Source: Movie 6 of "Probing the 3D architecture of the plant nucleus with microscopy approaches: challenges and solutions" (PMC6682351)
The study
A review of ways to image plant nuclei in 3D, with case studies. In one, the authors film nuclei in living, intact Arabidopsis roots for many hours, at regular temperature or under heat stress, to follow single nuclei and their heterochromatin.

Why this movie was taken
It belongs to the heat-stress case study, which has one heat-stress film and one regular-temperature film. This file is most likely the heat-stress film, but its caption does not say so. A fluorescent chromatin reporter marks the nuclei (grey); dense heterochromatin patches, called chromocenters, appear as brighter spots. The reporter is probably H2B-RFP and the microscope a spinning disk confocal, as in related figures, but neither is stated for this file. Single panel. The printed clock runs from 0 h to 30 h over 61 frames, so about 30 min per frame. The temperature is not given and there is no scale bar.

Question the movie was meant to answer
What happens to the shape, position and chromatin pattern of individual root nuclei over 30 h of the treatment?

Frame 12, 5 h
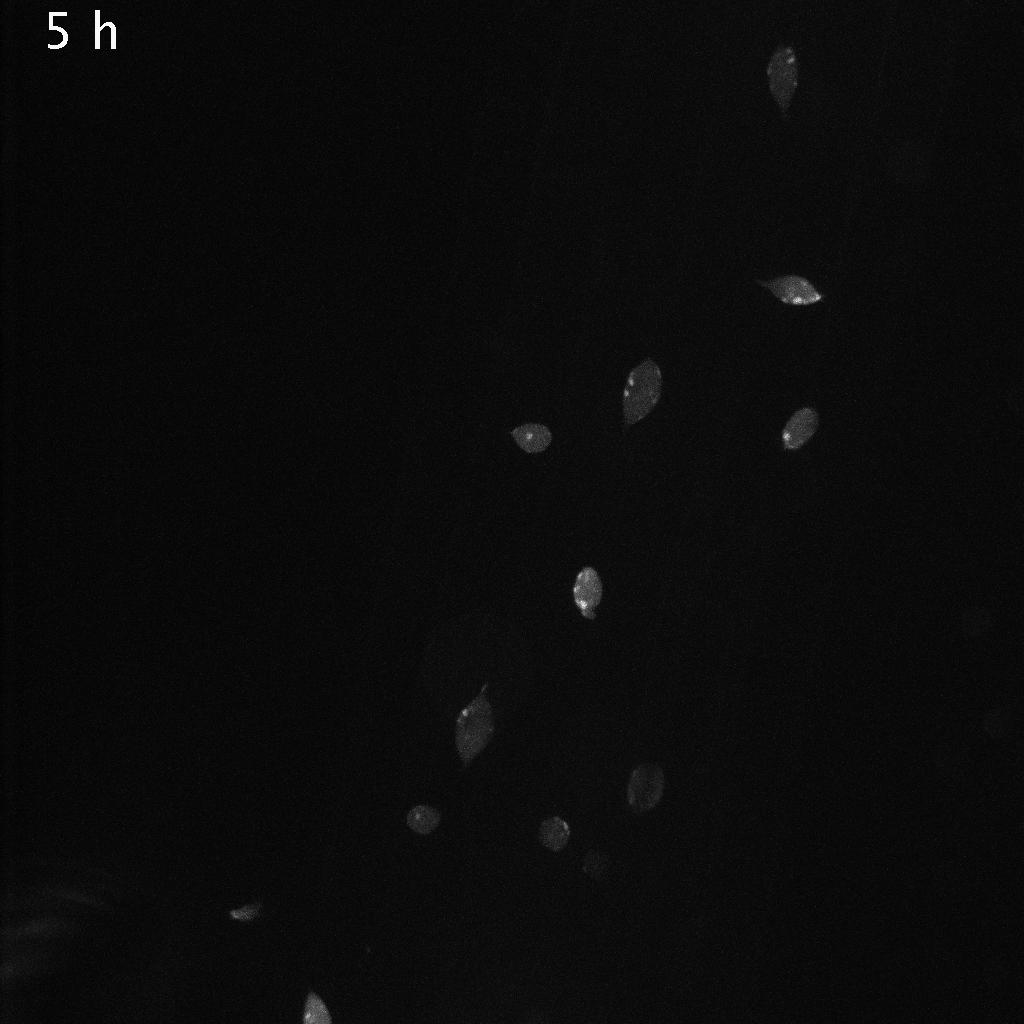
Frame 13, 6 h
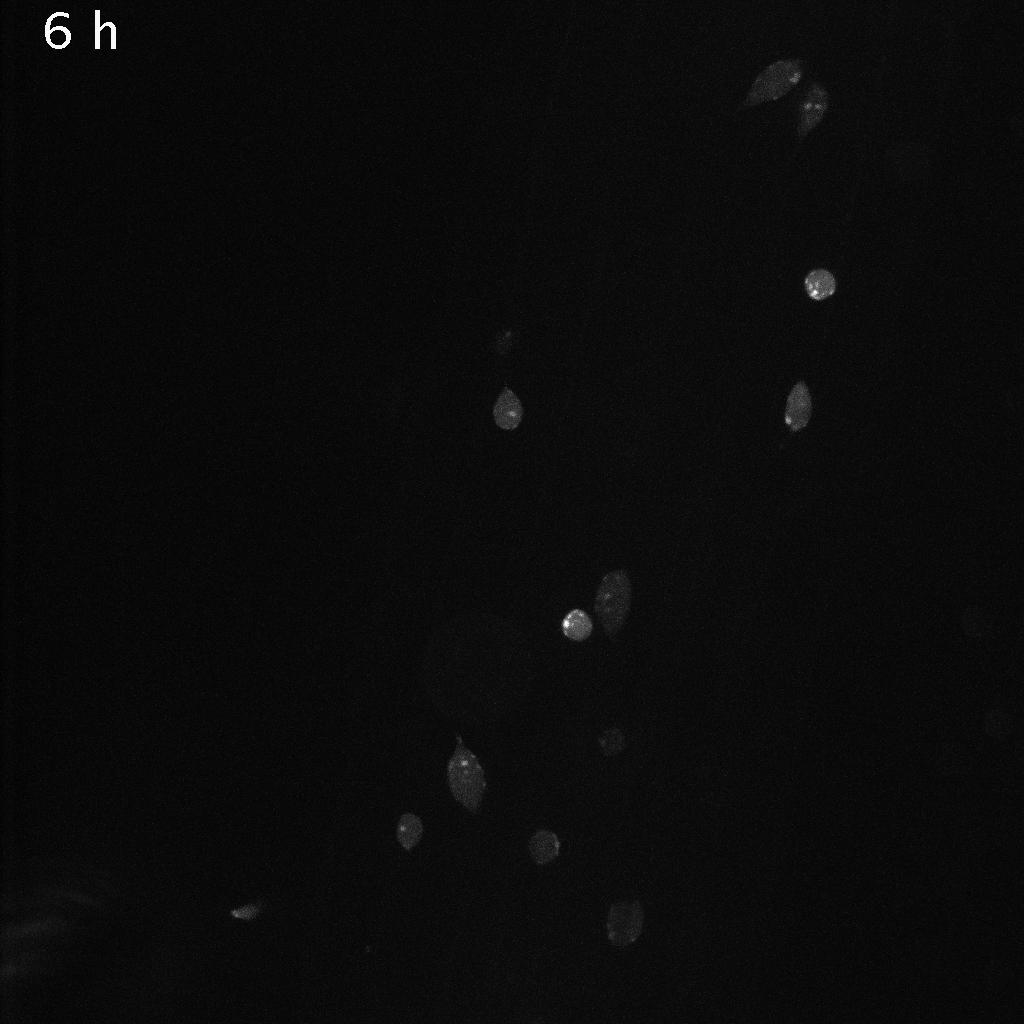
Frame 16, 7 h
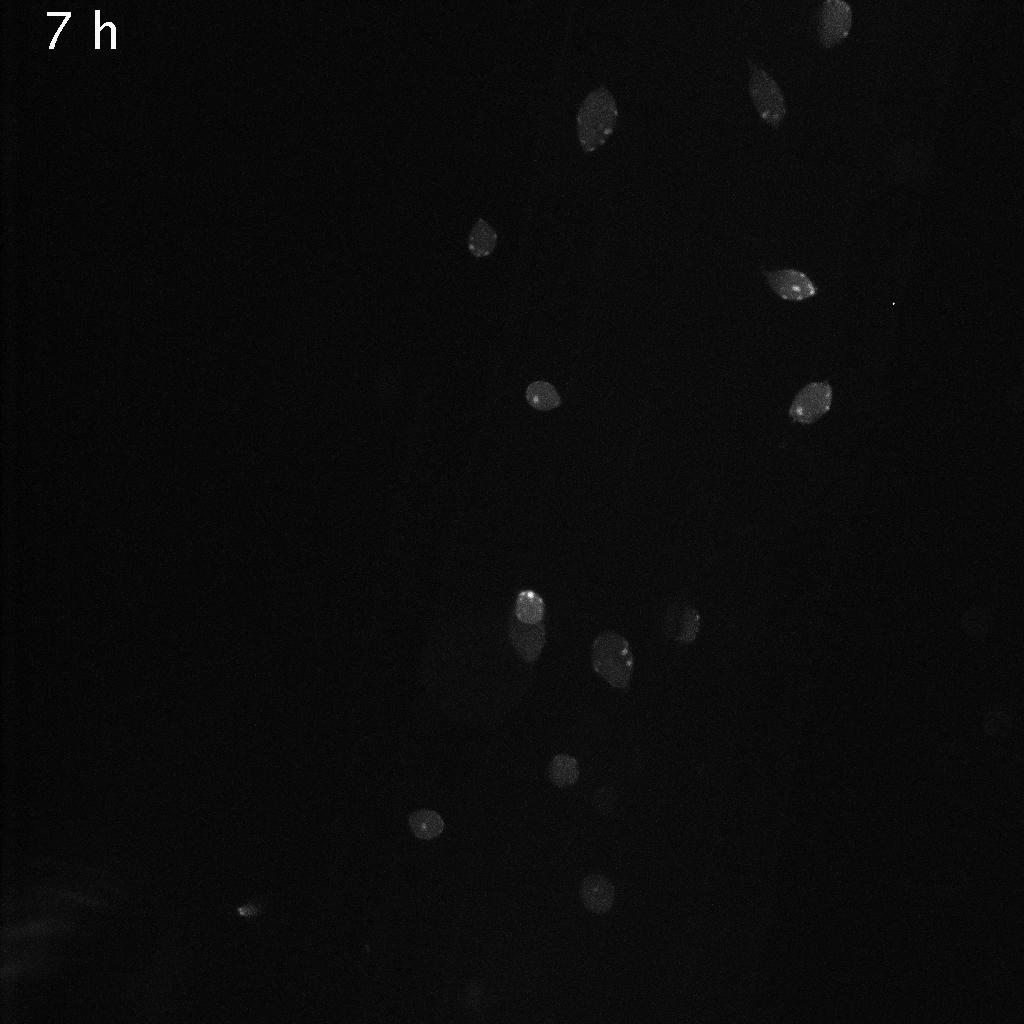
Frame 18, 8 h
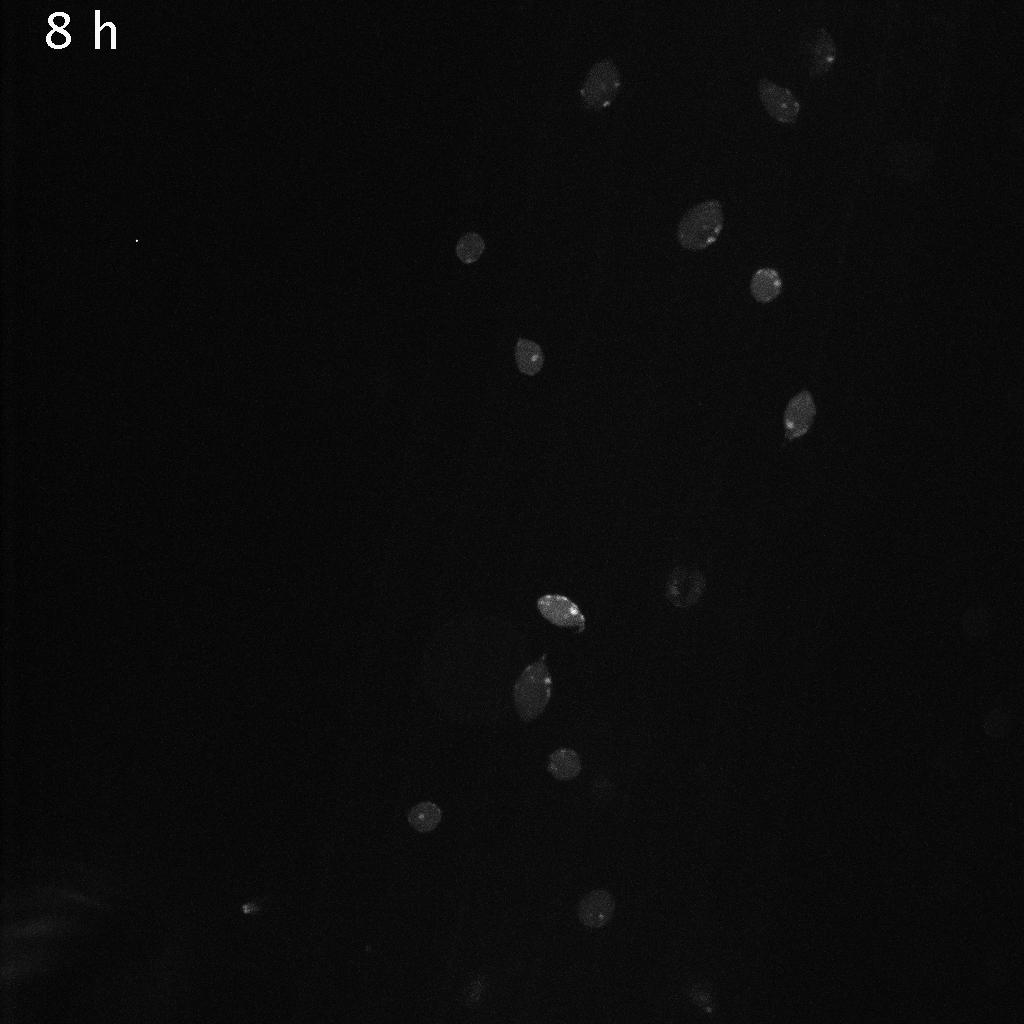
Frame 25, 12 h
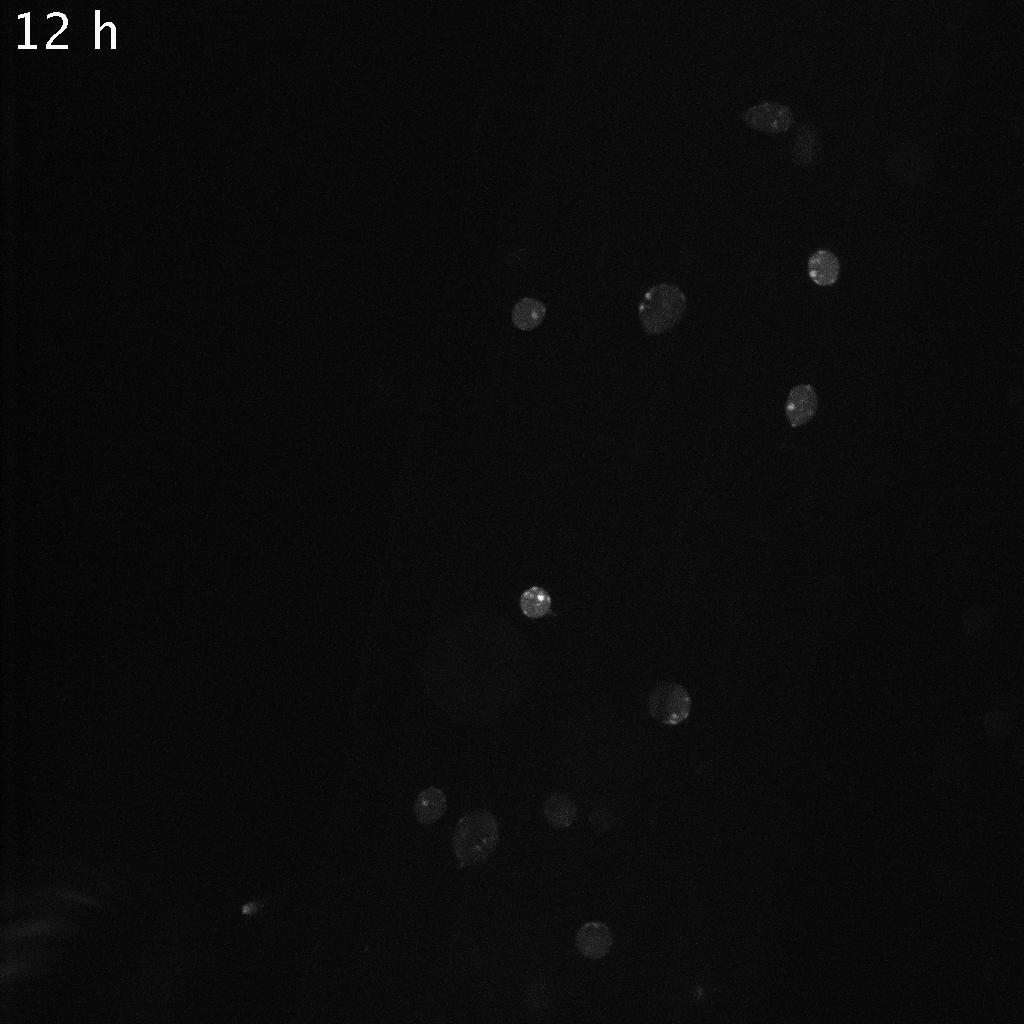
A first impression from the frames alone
Nuclei round up hours before transport slows. The frames show spindles becoming ovals or discs from about 5 h. By 12 h the typical length is only about 1.3 times the width, yet nuclei still make runs of four to five lengths between 8 and 12 h. Clear slowing comes only after about 16 h. If failing actin-myosin traction caused the rounding, motility should fail first or together with it. The order suggests that shape and transport respond separately, with an early change in the lamina-like layer, nuclear volume or microtubules. In other work isolated nuclei keep their spindle shape when actin or microtubules are broken down, which fits a nucleus-intrinsic step. The delay of hours also argues against immediate cytoskeletal collapse.

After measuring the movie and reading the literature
Rounded nuclei still move in a heated root
In one film of an Arabidopsis root under heat stress, cell nuclei lose their spindle shape and 7 of 18 tracked nuclei still travel more than one nuclear length in half an hour while nearly round, but shape was lost before movement in only 3 of the 5 nuclei that could be followed long enough to compare.

The tests this claim needs first, since some came out against it. The claim says nuclei round up hours before transport slows. Of the five nuclei followed through the whole transition, shape reached its halfway point first in three and movement first in two (n0, n4); only n2 is a clear case with a large lag. A spindle seen end-on looks round, so I repeated the timing with nuclear width, which rotation does not reduce: the lag became 4.1 h with a range from -4.2 to 8.1 h, not resolved. Second heated roots, a pre-heat baseline and 3D stacks are not available.

What is seen. Averaged over 18 tracks in one root, aspect ratio falls from 2.24 at 0-2 h to 1.15 at 12-14 h, while median steps are 23-35 px per half hour until 8 h and 8 px by 14-16 h. Fitted half-times are 1.7 and 8.0 h; removing any one track leaves 1.5-2.0 and 7.9-9.5 h. Rounding thus begins in the first hours, not at 5 h, and slowing is gradual. Mock nuclei stay elongated and keep making long steps for 30 h. Most robustly, 16 identity-checked steps of more than one nuclear length were made by nuclei round at both ends, in 7 of 18 tracks; 14 steps in the same 7 tracks survive removal of ambiguous links. Nuclei 21 and 2 moved 95-147 px in single intervals. Eleven other such steps failed the identity check, including some I first relied on.

What is untested. The first reader proposed separate shape and transport responses, with an early nucleus-intrinsic step in lamina, volume or microtubules. No such structure was labelled. A single graded loss of traction, with elongation failing first in some nuclei, explains the average order, the nuclei in which both fall together, and the already reduced movement relative to mock at 0-2 h. It fits mutants of myosin XI-i and WIP/WIT, whose nuclei are round and slow. Long moves by round nuclei are its weak point; passive streaming or a partial separation, as a WIP1 chimera shows between cell types, could explain them. Lamina-like proteins disperse in heat, but that study found shape kept after three days.

What is new. The source already reports rounding and reduced movement, without order or numbers, and none of Figures 1, 4, 5 or 6 plots the heat experiment. What remains is a modest addition: in this root some rounded nuclei still move far. Deciding it needs 3D tracking every 5-10 min from before heat, in several roots, with actin and WIT1 or myosin XI-i reporters.

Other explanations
1. Separate shape and transport machinery (first reader, general form), about 0.2. For: average lag; a WIP1 chimera supports pollen nuclear transport but not trichoblast shape. Against: order reversed in 2 of 5 nuclei; lag unresolved by width.
2. Early nucleus-intrinsic lamina, volume or microtubule step (first reader, specific form), about 0.1. For: CRWN1, CRWN4 and KAKU4 leave the periphery in heat, crwn1 and crwn4 nuclei are spherical. Against: that heat study found shape and size kept after 3 days at 37 C, in other tissue. Isolated nuclei keeping their spindle shows persistence without cytoskeleton, not what removes the shape in heat.
3. Passive carriage of untethered nuclei by streaming, about 0.1. Gives round moving nuclei; untested.
4. Projection: spindles turning end-on. Explains part of n4 and n15, not n21 (stable disc) or the mean width gain from 23 to 31 px. As sole cause of the lag, about 0.05.
5. Composition and linking: different nuclei contribute at different times (n12, n19, n21 enter already rounded) and 11 of 29 round long steps fail the identity check. May account for much of the apparent lag size, about 0.05 as sole cause.
6. Phototoxicity or bleaching: mock fades too without rounding, under 0.03.

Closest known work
NEAREST: PMC6682351 (source, opened): same film; rounding and slowing already reported. Left as new: the average order and the round nuclei that still make long steps (7 of 18 tracks).
PMC8222917 (opened): review; kaku1/myosin XI-i nuclei spherical and much slower; isolated nuclei keep their spindle shape (citing Sakamoto and Takagi 2013). Differs: mutants or isolated nuclei, no heat or time order.
PMC13200780 (opened): wip123 nuclei round and less mobile in root hairs; the WIP1-SINE1KASH chimera separates pollen transport from trichoblast shape. Differs: genetic, different cell types, no heat.
PMC10356608 (opened): heat disperses lamina-like proteins, yet shape and size are kept after 3 days at 37 C. Differs: opposite shape result, one late time.
PMC3982112 (opened): review; root-hair nuclear movement is actin-based; microtubule loss changes nuclear morphology.
Searches for heat, rounding and order found no report of the lag; they cover titles and abstracts of open papers only.

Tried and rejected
A check returned nothing; rewritten as a check.
Automatic linking swapped identities in crowded places, so frame ranges were restricted after viewing labelled frames; the later identity check still rejected 11 of 29 round long steps. The all-track step half-time includes unchecked links. The first-draft comparison of 19 of 67 round vs 3 of 42 elongated positions moving far is not used as evidence: it includes unchecked links and mixes mobile round nuclei with slow elongated ones.
AR vs step within time windows: no correlation (rho -0.08, -0.11, -0.01).
Median AR rises again to 1.3-1.4 after 20 h while steps stay at 2-9 px, so late shape does not follow movement either.
Static debris was excluded from mock; mock steps are lower bounds (180 px link limit) and its links were not identity-checked. Nearest-neighbour distances agree in direction but depend on density.
Cannot be run here: 3D aspect ratio and volume, movement in depth, pre-heat baseline, a second heated root, cytoskeleton or envelope reporters, physical speed (no scale bar).

